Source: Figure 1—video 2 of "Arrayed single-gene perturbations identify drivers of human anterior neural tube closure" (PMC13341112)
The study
The authors grow human pluripotent stem cells on hexagonally arranged 250 µm Matrigel micropatterns (100 µm apart, edge to edge), turn the colonies into hollow 3D cysts, and differentiate them towards neural and surface ectoderm: two days of TGFβ, BMP and WNT inhibition, then BMP4 with TGFβ and WNT still inhibited. They use these organoids to test genes in tissue shaping.

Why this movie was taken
It is part of the basic description of the organoid model; no gene knockdown is mentioned for it. One hexagonal set of seven organoids (six outer, one central) is seen from above. The single grey channel is SiR-actin, a live dye for actin (brighter means more signal). The caption gives hours 9–33 after BMP4 addition, one frame per 60 min; the file holds about 47 distinct frames, so the true interval is unsure. No clock or scale bar is visible in the frames supplied (caption: bar 300 µm). The exact H1 line and the microscope are not stated for this movie.

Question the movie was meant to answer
How do the shape of each organoid and its actin distribution change over this period, and do the outer and central organoids differ?

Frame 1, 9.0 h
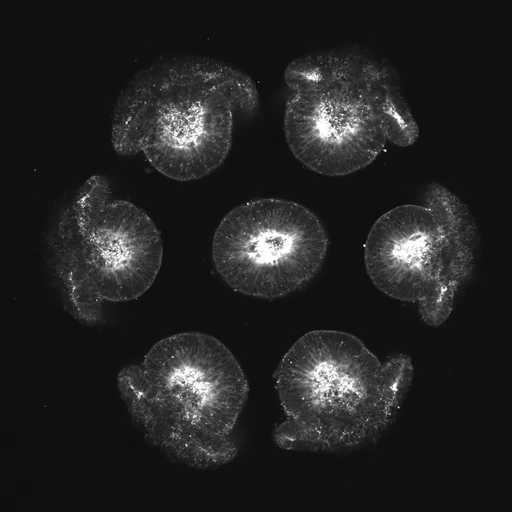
Each organoid is a closed epithelial cyst of human stem cell-derived ectoderm, with its cells' apical surfaces facing an inner lumen and their basal surfaces facing outward. In such epithelia, actin concentrates with myosin at apical junctions, where contraction can narrow cell apices and bend the sheet. BMP4 normally pushes ectoderm toward surface ectoderm, while cells sheltered from it stay neural. The movie asks how these tissues reshape together, and whether an organoid's place among its neighbours matters.

At 9 h it already does. The central organoid is a slightly oval ring of tall cells, their lateral borders running as radial actin striations from a thin basal rim to an intensely SiR-actin-rich apical centre. The six outer organoids keep this thick, probably neural wall on the side facing the group, but their outward sides spread into a dimmer, speckled crescent ending in paired lobes. Bright streaks inside several lobes probably mark apical surfaces of a folded wall or narrow lumen extensions.

The bias is older than this movie. In the companion recording of hours 0–7, outer organoids already have a thick inward and a thinner outward wall at the start, while the central one is an even ring. A BMP4 gradient is therefore unlikely to have created the axis, although it could reinforce it, with exposed sides responding most. The crescent could be prospective surface ectoderm, but actin alone cannot establish fate, and one optical plane may miss tissue above or below.

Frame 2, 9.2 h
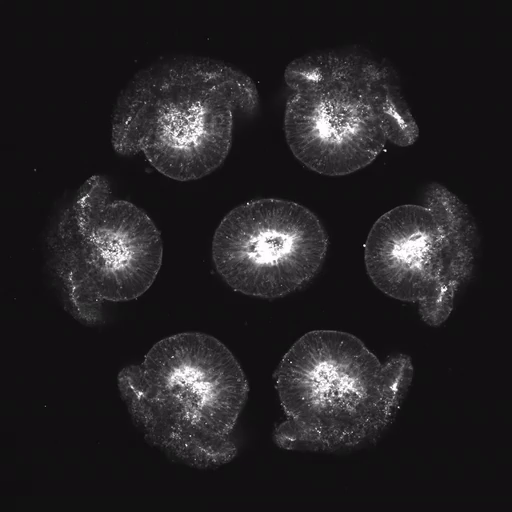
The organoids show no visible reshaping over this step: the central ring, the thick inward-facing walls and the outward lobes keep the same outlines, and SiR-actin stays concentrated at the same apical centres and lobe streaks. Even the fine actin speckles match. Cortical actin in living epithelia usually turns over within seconds to minutes, so such an exact match probably means the same exposure is shown twice. The pair therefore cannot tell us that the tissue is at rest, and the difference between outer and central organoids remains a starting condition whose growth or decline later frames must show.

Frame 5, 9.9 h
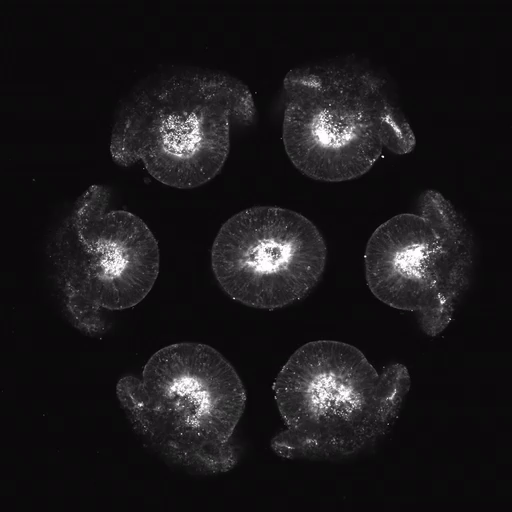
The tissues keep their overall architecture but begin to show modest change. The fine actin speckles have now rearranged, as expected of a living cortex and consistent with the previous pair being one repeated exposure. In several outer organoids the apical actin forms a more sharply bounded domain: compact in one, and in two others an arc along the inner face of the thick wall, open toward the dimmer outward tissue. This could mean that the thick-wall cells are gathering apical actomyosin, or that the lumen is widening beside them.

The central organoid keeps its closed apical ring and becomes only slightly rounder, so the outer–central difference persists. The lobes also remain, although actin streaks weaken in some. The outward crescents lose roughly a quarter to two-fifths of their signal, while the central wall loses less than a tenth. The cell-free medium darkens too, which a focus change alone would not cause, so less free dye or a change in exposure probably contributes. All seven organoids also shift together, and a plane change may add to the crescents' larger loss; constriction or actin loss cannot yet be claimed.

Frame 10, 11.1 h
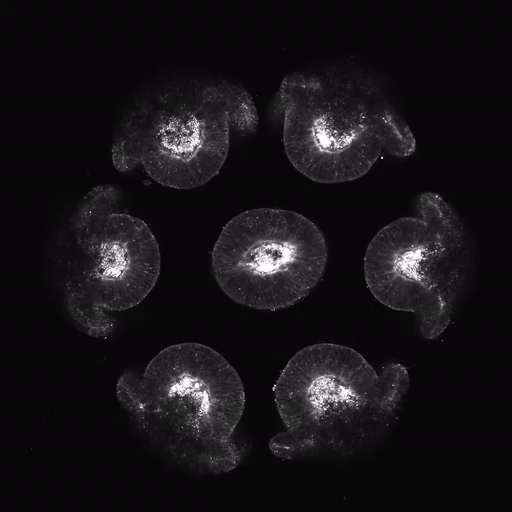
The thick walls now line their lumens with a more continuous apical actin boundary. In several outer organoids a thin SiR-actin line traces the wall's inner edge, and in one it forms a clear cup open toward the outward tissue. This fits a joined belt of apical junctions, possibly under actomyosin tension. The bright grains inside it are probably small apices or microvilli seen face-on, or material in the lumen. The basal outlines barely move, so the cups are not visibly bending the whole wall.

The outward crescents dim further while their lobes stay distinct, several with a narrow midline streak, as expected if two apical surfaces lie close together in a fold. The central organoid keeps its closed wall around a tapered, elongated apical domain, and the slight rounding noted earlier does not continue. The crescents lose about a third to a half of their signal in this hour, against roughly 5–15% in the thick walls and the central organoid. Dye loss common to the group cannot explain that difference. The outward tissue probably thins, tilts or leaves the optical plane, and the movie cannot yet say which.

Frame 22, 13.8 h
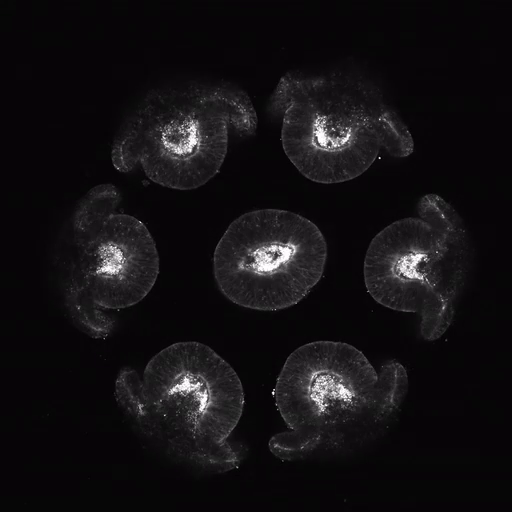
The thick walls are refining their apical surface while their overall form holds. Around the lumens of several outer organoids, the thin SiR-actin line has become a smoother, more continuous arc. In places a narrow dark gap now separates it from the bright grains inside. Neighbouring cells are probably aligning their junctional actin into a shared belt under tension, although a clearer optical section could also sharpen the line. The gap suggests that many grains are not on the wall's apical surface, making stained lumen contents, perhaps shed cell material, more likely than I allowed earlier.

The central organoid's apical domain becomes slightly slimmer and smoother-edged, but its basal outline barely changes. This argues against large-scale bending or strong lumen swelling in this plane. The outer organoids keep their open cups and outward lobes, several with clearer midline streaks that support closely apposed apical surfaces. The outer–central difference therefore persists, with no sign that the centre is developing an outward side.

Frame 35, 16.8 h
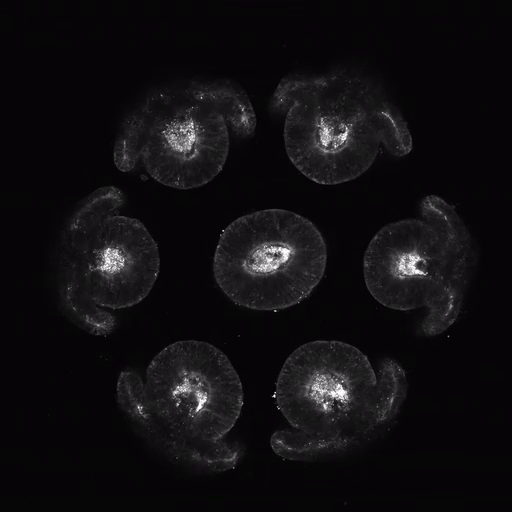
The organoids are drawing in their apical surfaces while their outlines hold. The central organoid's tapered lumen becomes a shorter, smoother oval within an almost unchanged basal rim, so its wall thickens at the lumen's two ends. Several outer lumens also become more compact, and the open mouths of some, such as the upper right and right-hand cups, begin to narrow. Apical constriction with cell elongation, or fluid loss from the lumen, could explain this, but a drift in optical plane could too, especially as luminal SiR-actin dims.

The clearer outer-only change is outward. Crescent signal rises by about 15–35% in the left, right and upper left organoids while the thick walls dim, so tissue is filling in there. In several organoids the lobes lengthen into curved bands around the thick wall's flanks, each with a midline streak; one now runs along much of the outward side. This fits a two-layered fold with apposed apical surfaces, either extending toward its partner or coming further into the plane. The centre still makes none.

The smooth apical arc breaks into shorter segments in some outer organoids, so my earlier idea of a steadily maturing tensioned belt is weakened.

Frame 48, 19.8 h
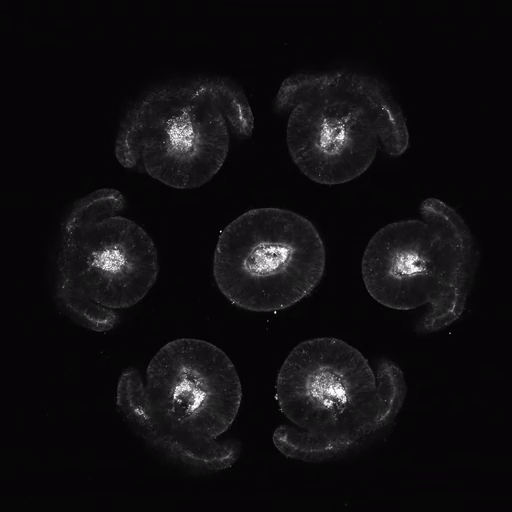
The outer lumens are becoming enclosed. At 16.8 h several still faced dim, speckled outward tissue; by 19.8 h a grey strip resembling the thick wall runs most of the way across the mouth in the upper right, right-hand and both lower organoids. This fits the wall's two edges drawing together ahead of the lumen, as apposing neural folds would, but tissue rising into the plane would look similar and no fusion is visible.

Farther out, the two lobes of each organoid increasingly look like the ends of one outward fold. In the lower organoid toward the right and in the right-hand one, formerly hazy tissue between the lobes resolves into a nearly continuous band with a longer midline SiR-actin streak; the left-hand one follows less completely. The free tips hugging the thick wall barely advance, so the change fills in along the outward side. Crescent signal in the upper left and both side organoids rises by about a third to a half while the thick walls hold steady or dim slightly, so overall staining does not explain it.

The central lumen shows little further shortening, so the drawing-in I described at 16.8 h has slowed. Its outline becomes slightly rounder, and its closed wall remains without a fold.

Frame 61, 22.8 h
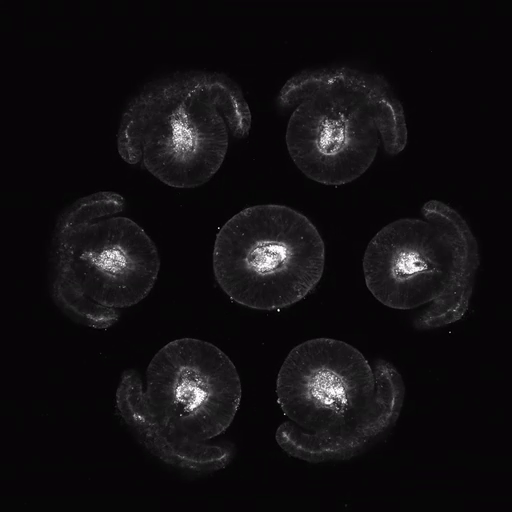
Several outer lumens are now closed off in this plane, while others taper outward toward their folds. In the upper left organoid the broad apical domain narrows and lengthens over several hours. By 22.8 h its tip leads into a speckled SiR-actin trail that arcs into the midline streak of the adjacent lobe. This is the best evidence so far that the streak marks apposed apical surfaces and that the fold's cleft continues from the main lumen, so thick wall and fold probably form one bent epithelium. The left-hand side organoid develops a similar outward tail, and the right-hand one keeps a pointed outward end with wall beyond it. Thick walls moving closer together could narrow the lumen, but the trail appears late, so a small focus shift may have revealed it.

The upper right lumen, an open cup in earlier hours, is now a compact oval lined by actin almost all round, with wall between it and the outward fold and only a few bright grains outside its tip. That is what edges drawing together would leave.

The central organoid changes differently. Its lumen shortens by about a tenth, spread over the three hours, as its outline becomes slightly rounder. It remains enclosed and fold-free, and the lobe tips barely advance.

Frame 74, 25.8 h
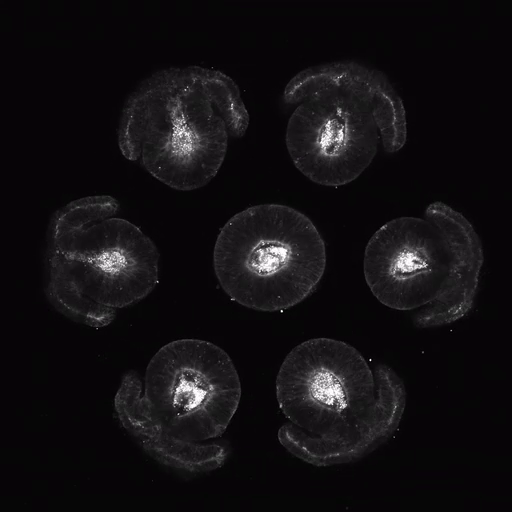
The thick walls of several outer organoids now flank a narrow outward neck of the lumen, as expected if their two edges are drawing together into opposed neural folds. In the left-hand organoid, the short tail lengthens mainly after about 24 h into a speckled SiR-actin band that nearly reaches the outward tissue, between the two lobes. The upper left lumen extends a similar but fainter neck, and the upper right lumen narrows, with bright spots beyond its outward tip.

The arcing trail seen at 22.8 h fades, so my picture of the lumen leading into one lobe should be revised: a midline neck with a lobe cleft branching to each side fits better. Zippering of the walls, with apical actomyosin, could narrow such a neck, but fusion is not visible. The upper left lumen also blurs, so tissue moving through the focal plane remains possible.

The central lumen stays closed and essentially unchanged, without a neck or continued shortening.

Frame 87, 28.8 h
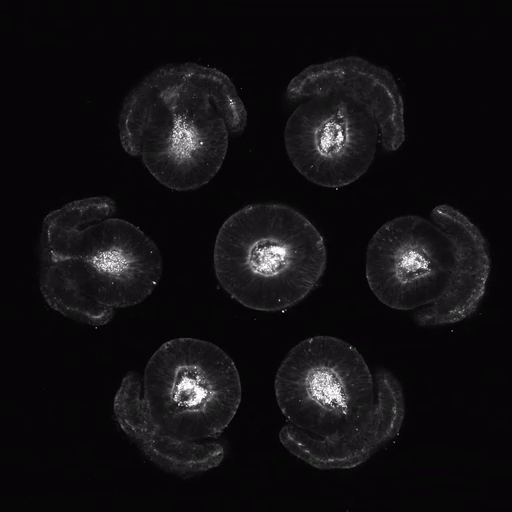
The left-hand organoid now gives the clearest view of the folded layout: its walls close to a fine midline seam. The speckled neck thins over several hours into a narrow SiR-actin line, which by 28.8 h ends in a bright node where clefts branch along both lobes. This supports the midline neck proposed at 25.8 h and fits apposed apical surfaces, but fusion or loss of the lumen connection is not visible. In the upper left organoid, the outward end of the neck flares into a dim patch as its link to the lumen fades, so the closing is not uniform.

The outward tissue is moving farther out in all six outer organoids, by roughly 5–15 µm in this interval (scaled from the 350 µm pattern pitch), most in the two side organoids and the lower right. In the upper right the cleft streak now nearly bridges the lobes. Tissue growth or spreading could do this, as could tissue rising into the plane; steady inward outlines make sideways drift unlikely. The central lumen becomes rounder within an almost unchanged wall and still forms no neck or fold, so the contrast with its neighbours persists.

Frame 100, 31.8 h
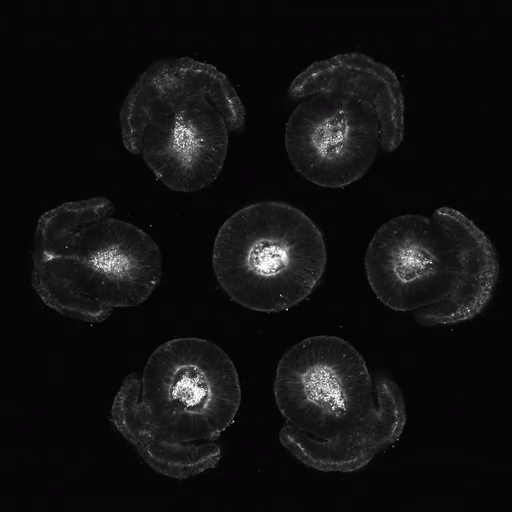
The outward tissue of all six outer organoids is still extending away from the centre, farthest in the two side organoids, and the left-hand midline seam lengthens with it. As the left organoid's outer edge moves gradually outward, the SiR-actin node travels along, sharpening into a small triangle where the lobe clefts branch. The lumen's outward tip barely moves, so the seam seems to be drawn out between lumen and node. This looks more like growth or spreading of the fold and wall rims than a zipper advancing along a fixed neck, although tissue rising into the plane could contribute.

The right organoid now shows a fainter version of the same layout. A fine line, clear from about 30 h, runs from the lumen's outward tip across the wall and into the folded tissue, as expected of two apposed wall edges, and its lumen gains a crisper actin border along one side. A second organoid with a midline line makes the left-hand seam less likely to be an oddity of one cyst.

The upper left organoid's outward patch also moves outward, spreading into diffuse speckle, cut off from its lumen in this plane. The lower lumens mainly rearrange their contents and borders. The central organoid keeps its closed ring, so outward extension still distinguishes the outer organoids.

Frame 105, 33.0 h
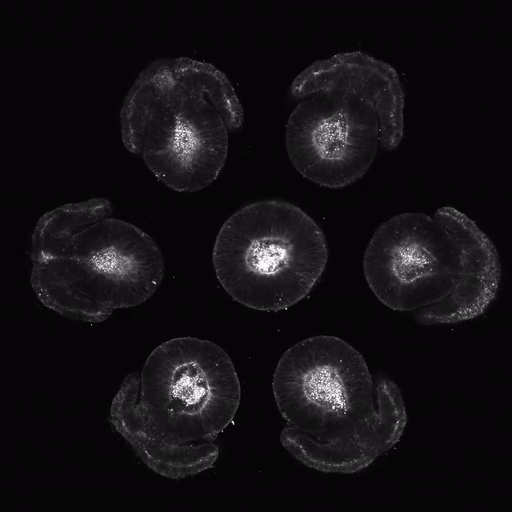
The upper left organoid's outward apical patch gathers again into a compact SiR-actin speckle between its two lobes, whose clefts lie to either side. This resembles the left organoid's node and supports a shared folded layout, so the spreading at 31.8 h was not a lasting dispersal. No seam links it to the lumen in this plane. The left organoid's midline seam and the right one's fainter line persist, but the left node loses its sharp triangle, probably through apical rearrangement or a slight focus change.

The lower left lumen opens wider gaps around its bright contents, exposing a more complete apical actin lining, which fits loose contents rather than wall actin. The central lumen is slightly more angular, a small change beside the central organoid's slow rounding: its outline, about 14% longer than wide at 13.8 h, is now within about 4% of circular.

By the end, the outer organoids combine thick-walled, largely enclosed lumens with outward folds, while the centre remains a closed ring. Position clearly matters here, but actin alone cannot show whether BMP4 exposure or cell fate causes it, and neural-fold fusion was never visible.

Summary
Each organoid is a closed ectodermal epithelium, with apical actin lining a lumen and basal surfaces facing out. At 9 h the outer six already combine a thick, probably neural wall facing the group with a dim outward crescent, possibly prospective surface ectoderm. The central organoid is a closed, slightly oval ring.

At 11 h several outer lumens are apical actin cups, open outward. Between about 14 and 21 h tissue fills in on the outward side, the mouths narrow, and wall comes to lie beyond the lumen in four of the six; the crescents resolve into two-layered folds with midline SiR-actin streaks, suggesting apposed apical surfaces. From 23 to 29 h the left and upper left lumens extend outward necks. The left one narrows to a seam ending in a node between two lobes, and a fainter midline line appears in the right organoid from about 30 h. From about 20 to 33 h the outward tissue of all six advances by roughly 40–55 µm (scaled from the 350 µm pattern pitch), while their inward edges barely move.

The centre keeps its ring, but slowly rounds: its outline goes from about 14% longer than wide to 4%, and its lumen shortens. Tissue rising into the plane could contribute throughout, and fusion was never visible.

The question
The movie answers this largely, in one plane. At 9, 19.8 and 33 h all six outer organoids have an outward side and paired lobes, while the central one has neither. Outer shape changes through narrowing and enclosure of the lumen (14 to 21 h), better-defined folds and outward extension (20 to 33 h, all six); the central radius grows only a few micrometres over that last period. Actin stays strongest around and within the lumens, with midline lines in two organoids late on. From 9 to 12 h measured crescents lose about 60–70% of their signal and walls about a quarter to a third, so shared dye loss is not the whole cause. A commentary on this model describes thickening, apposition and closure into a tube in nearly every replicate (PMC12440350), which fits the order here. One central organoid and no fate marker leave mechanism, and whether closure is complete, unresolved.

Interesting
1. The outer organoids' folds all point away from the group. In the companion 0–7 h recording this axis already exists at BMP4 addition, so a BMP4 gradient probably reads or reinforces it rather than creating it; something about neighbours during the earlier inhibitor days may set it. I am confident of the alignment, less of the cause. Removing chosen neighbours before or after BMP4 addition, then staining for pSMAD1/5, TFAP2A and SOX2, would test this.

2. The left-hand seam lengthens while the lumen tip barely moves and the node travels outward. Fold growth may draw out the apposed walls, rather than a zipper closing a fixed gap. Confidence is low to moderate: the lengthening is clear in one organoid, though a second shows a midline line. Volumetric imaging with ZO-1 and membrane reporters, plus local myosin inhibition or laser cuts, could separate these.

3. Bright grains rearrange inside lumens, and in the lower left a gap separates them from the apical lining at 33 h. They may be shed apical fragments or dying cells, so lumen brightness may overstate wall actin. I am moderately sure. Membrane and cleaved-caspase staining, or genetically encoded LifeAct, would help.

